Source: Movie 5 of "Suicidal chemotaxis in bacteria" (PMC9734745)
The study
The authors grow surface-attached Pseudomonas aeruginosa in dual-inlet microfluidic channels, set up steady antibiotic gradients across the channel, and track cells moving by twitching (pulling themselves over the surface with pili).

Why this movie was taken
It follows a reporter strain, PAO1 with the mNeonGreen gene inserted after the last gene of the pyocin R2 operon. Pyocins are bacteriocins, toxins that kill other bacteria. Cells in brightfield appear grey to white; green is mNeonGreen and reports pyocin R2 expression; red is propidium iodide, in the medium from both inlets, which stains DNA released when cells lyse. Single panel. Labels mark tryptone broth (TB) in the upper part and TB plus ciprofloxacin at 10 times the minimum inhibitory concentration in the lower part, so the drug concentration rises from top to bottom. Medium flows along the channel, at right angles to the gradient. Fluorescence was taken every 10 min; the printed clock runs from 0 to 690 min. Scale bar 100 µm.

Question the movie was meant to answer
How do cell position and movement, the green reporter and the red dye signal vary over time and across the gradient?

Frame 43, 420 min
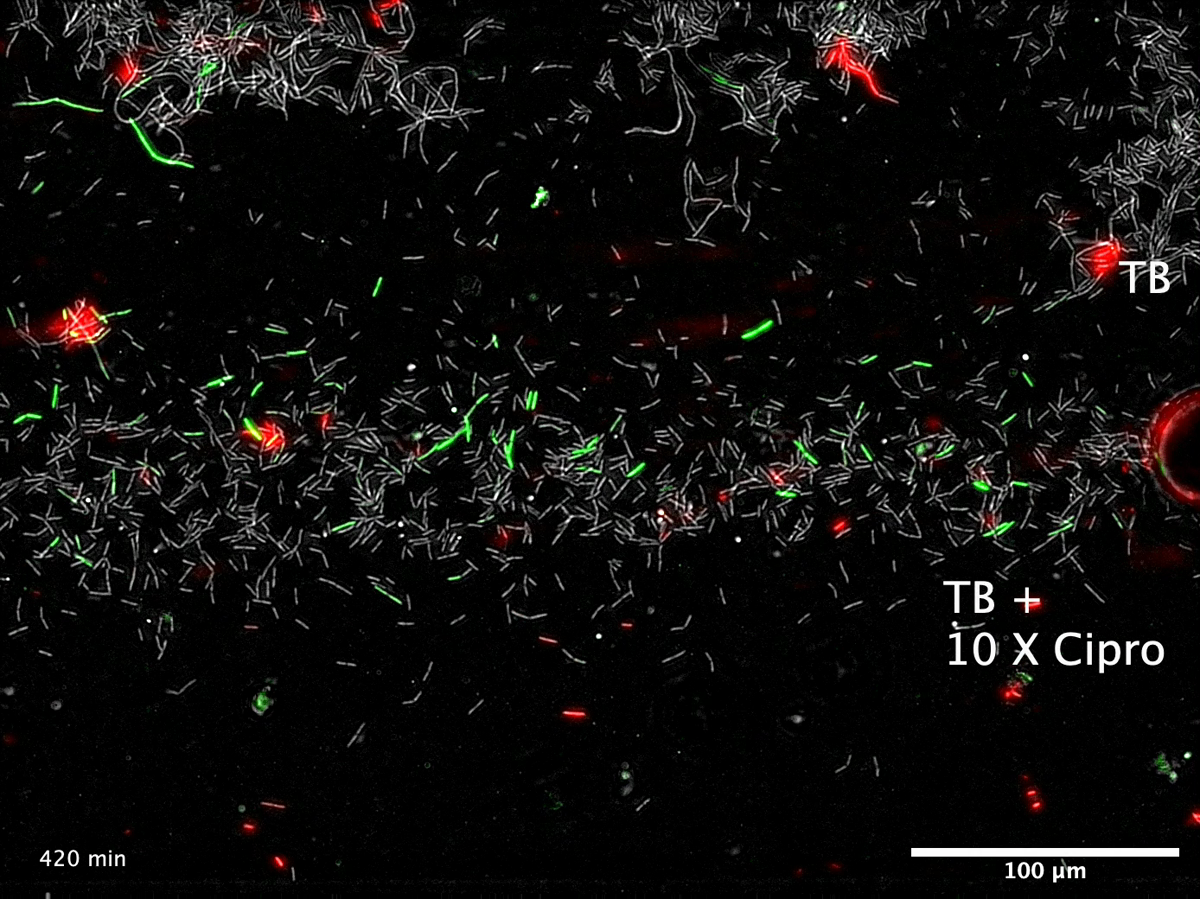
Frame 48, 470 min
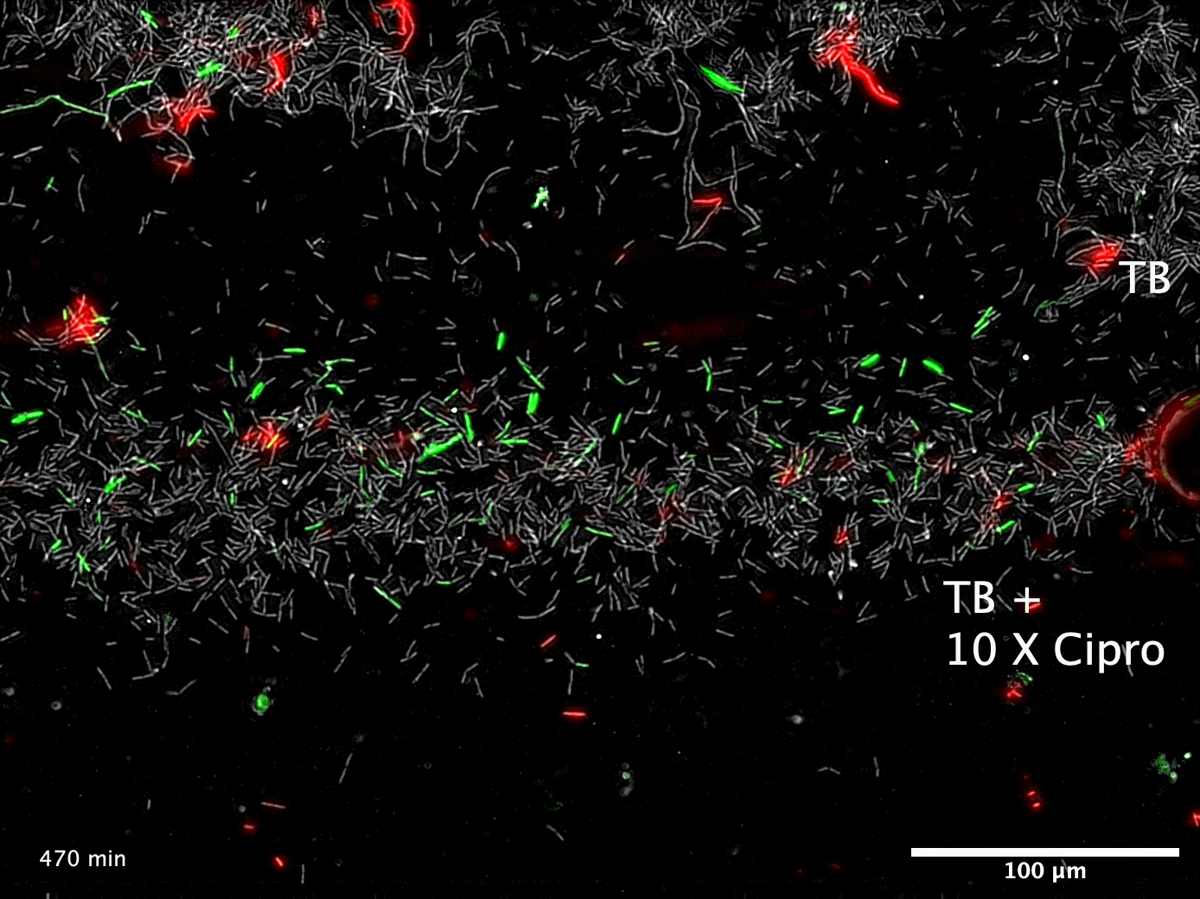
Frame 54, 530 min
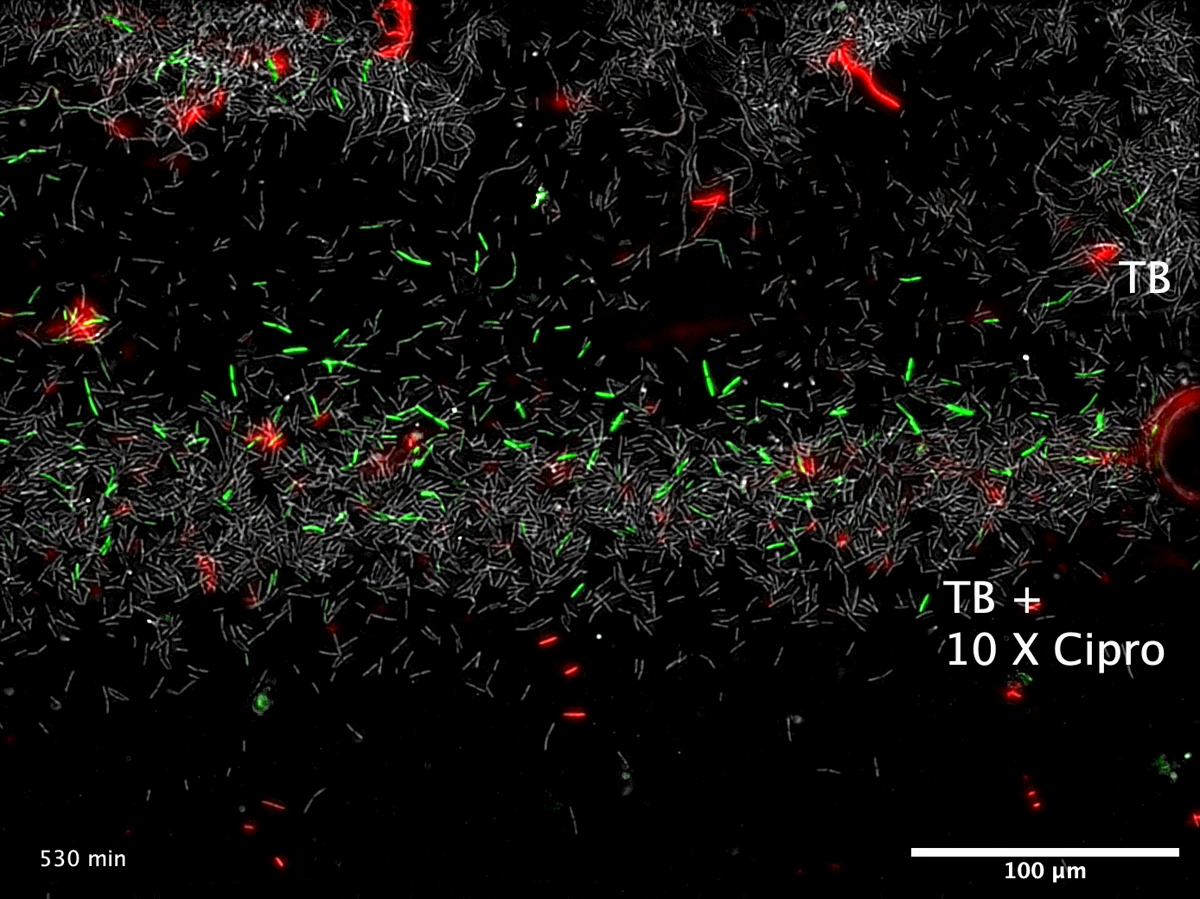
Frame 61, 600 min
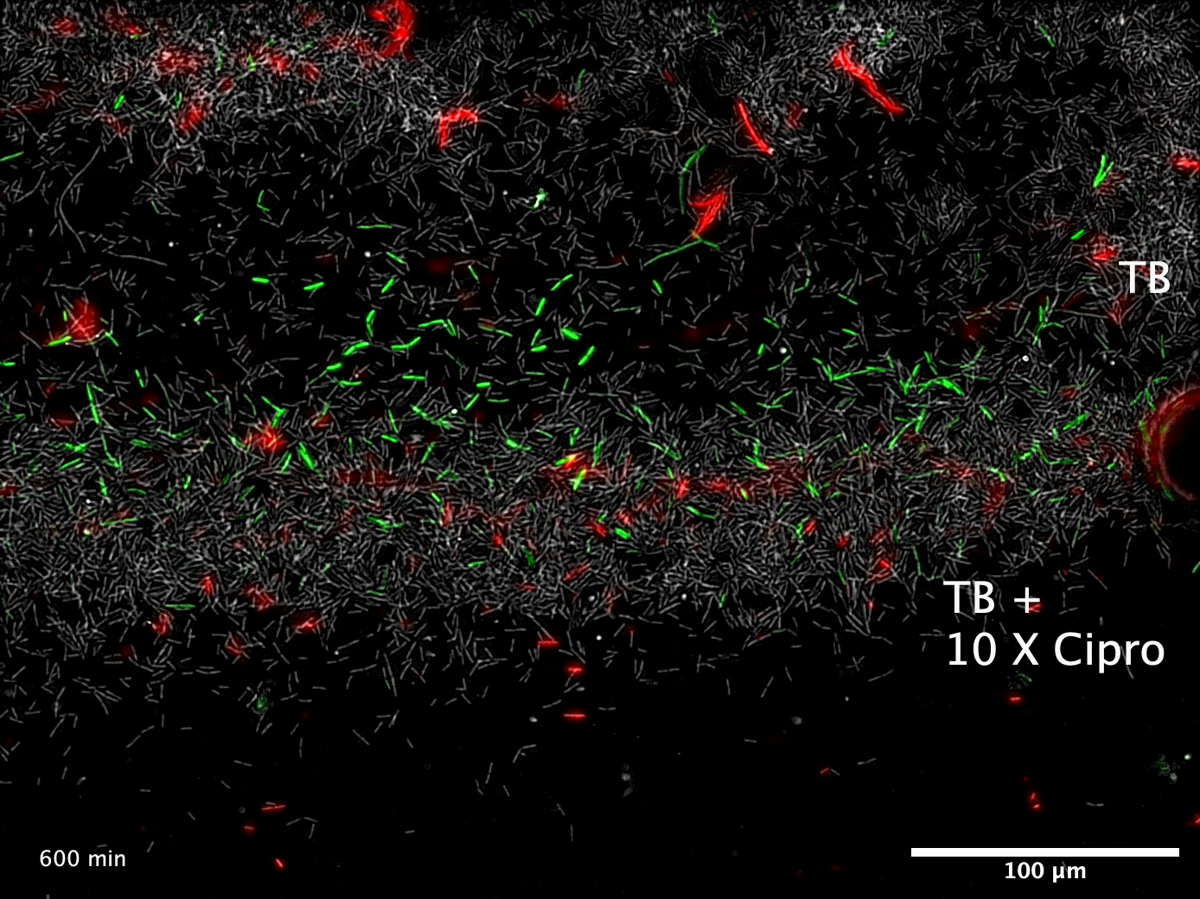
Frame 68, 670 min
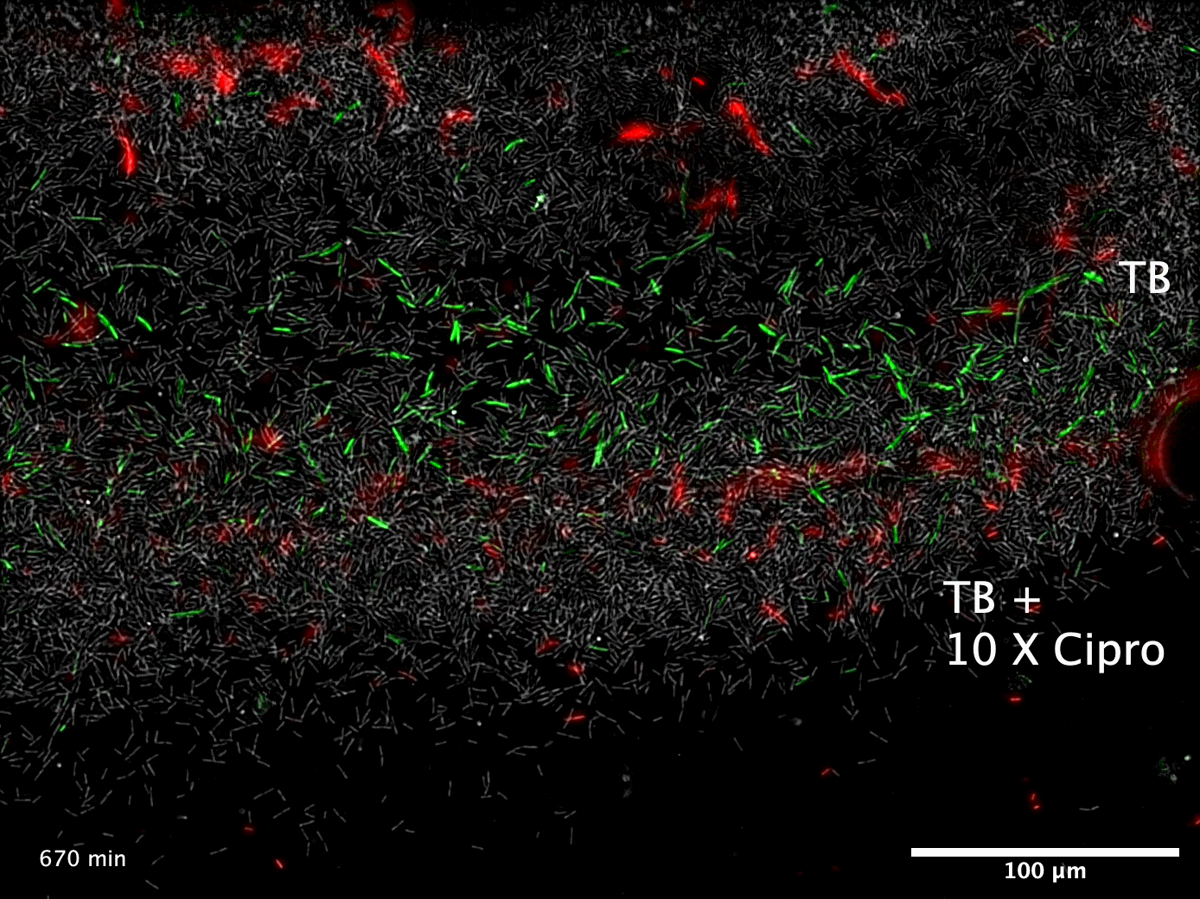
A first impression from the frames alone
The induction zone moves toward lower drug while the population edge moves toward higher drug. Seen: around 390-530 min mNeonGreen-positive rods are common inside the belt and on its low-drug flank. By 650-690 min they are concentrated in the formerly empty gap, and the belt interior is mostly reporter-dark with stained DNA. The drug-side cell edge advances over the same period. Inference: a fixed dose threshold would keep producers in one place. The band may instead mark time since arrival, because the founders, the belt cells and the gap cells each seem to induce very roughly 1-2 h after they appear. Other options are that producers have been used up inside the belt, leaving non-inducing or poisoned cells, or that local drug exposure has changed.

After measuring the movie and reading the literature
Toxin-making zone shifts slightly toward lower drug
While the bacterial population pushed further into an antibiotic, the zone where cells switch on a toxin gene shifted back toward lower drug by roughly 10-16 µm, returning to where the first cells had switched it on, and the cause is not known.

Tests that failed or could not be run come first. I had expected that a fixed drug-dose window plus an induction delay would explain the late producer band. It does not: with an 80-min delay it predicts no shift toward low drug, against 16 µm observed, and letting each row have its own delay barely helps. Single-cell exposure times, a drug tracer and a replicate are all missing.

What is seen, in one field of P. aeruginosa carrying a pyocin R2 reporter, is this. The population edge advances about 60 µm toward ciprofloxacin between 360-420 and 650-690 min. Raw green position exaggerates the opposite move because the low-drug gap fills with cells. Yet after dividing by local cell number the expressing zone still shifts: its centre moves 16 µm toward low drug by counts (CI 6-24; 8 of 9 columns) and about 11 µm by area. The area peak stays within one row, 127-142 µm, and a moving-band fit is only marginally nonzero, so this is mainly a change of flanks. The gap fraction rises from 1.6 to 7.8% in 9 of 9 columns; the drug-side half of the belt falls from 4.5 to 2.5% in 7 of 9; the low-drug half of the belt is not lost, so the belt as a whole does not go dark.

Nor is it a one-way retreat. Of 52 early producer tracks, 23 began in the gap. The gap then went nearly dark at 350-440 min and recovered. Producers moved toward drug until about 600 min and then showed no bias, 10 against 13; the late gap producers are therefore more likely newly induced than returning from the belt (inference).

Position clearly matters: drug-side rows filled with cells but stayed at low fractions, which excludes a clock of arrival alone. Cell history, lysis or dilution on the drug side, where stained DNA per cell rises 1.6 to 5.9, and slow change of the local drug or nutrient field all remain possible. Falling brightfield contrast and crowding limit the denominators; one area threshold gives a weaker shift.

The source paper plots the expressing proportion at 10 h only, and my peak agrees with it. Figures 1-4, S11 and the text of the supplement show no reporter time course. None of the 4 other movies carries the reporter. Delayed, partial bacteriocin induction is known for colicin E2 and terminal pyocin expression for P. aeruginosa. What is left is a modest, unreplicated shift of unknown cause.

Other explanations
1. Filling of the gap alone, with a truly fixed normalised profile (about 10%). For: raw cell numbers in the gap rise severalfold and area peak stays. Against: normalised centroid shift excludes zero, gap fraction up in 9 of 9 columns.
2. Position-free clock since arrival, as the first reader suggested (about 3%). Against: rows at 231-246 µm pass 50 cells by 490-540 min but stay at 1.5% or less; the one-fraction model is worse at every lag.
3. Dose-dependent lag alone (slower induction at lower drug) (about 7%). Best lag by row shows no such order: slope +0.73 min/µm, CI -0.23 to 1.51 for 82-187 µm, if anything opposite; it does not reproduce the shift.
4. Drug field or medium at the surface changes, for example the TB-side biofilm alters flow, or cell density, nutrients or lysate products alter induction (about 25%). For: residual shift after lag models; biofilm thickens on the TB side. Against: gap also induced at 0-340 min, so the shift is a return rather than a new place; paper's fluorescein gradient was steady, but that was a separate run. Not excluded.
5. Display or counting artefact (about 10%). For: belt grey P90 falls 105 to 72 and crowding limits counts; compressed overlay. Against: green brightness falls modestly in all zones (about 100 to 77-86), shift seen by count and by 4 of 5 area threshold pairs; at g50 c90 it is only 151 to 145 with overlapping CIs.

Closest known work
PMC9734745 (source, opened): same mid-channel producer peak at 10 h, producers moving to drug, band and biofilm growth. Left as new: the change over time of the normalised profile, the gap's dark interval, the drug-side fading.
PMC4353708 (opened, passages): E. coli colicin E2 under mitomycin C; more cells respond and sooner as dose rises, floor near 60 min. Same: delayed, partial, dose-dependent bacteriocin induction. Differs: uniform dose, other species; the expected slower response at low dose was not seen here.
PMC8609362 (opened, passages): P. aeruginosa pyocin-GFP; a subset switches on and lyses. Differs: xerC mutant, no gradient.
PMC10896071 (search abstract only): levofloxacin, explosive lysis and filamentation, no gradient.

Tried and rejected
My first reading, fixed window plus 80-min lag: withdrawn as a sufficient cause after a check. Row-specific lag: fails. Raw green centroid as evidence: rejected because the gap fills. Position-free clock: rejected. One-way retreat since the start: rejected, onset-rate centres run 135, 131, 156, 160, 146, 147, 140, 139 µm. First tracking script stopped on a formatting error, rerun. Per-cell lag and tracer tests could not be run.

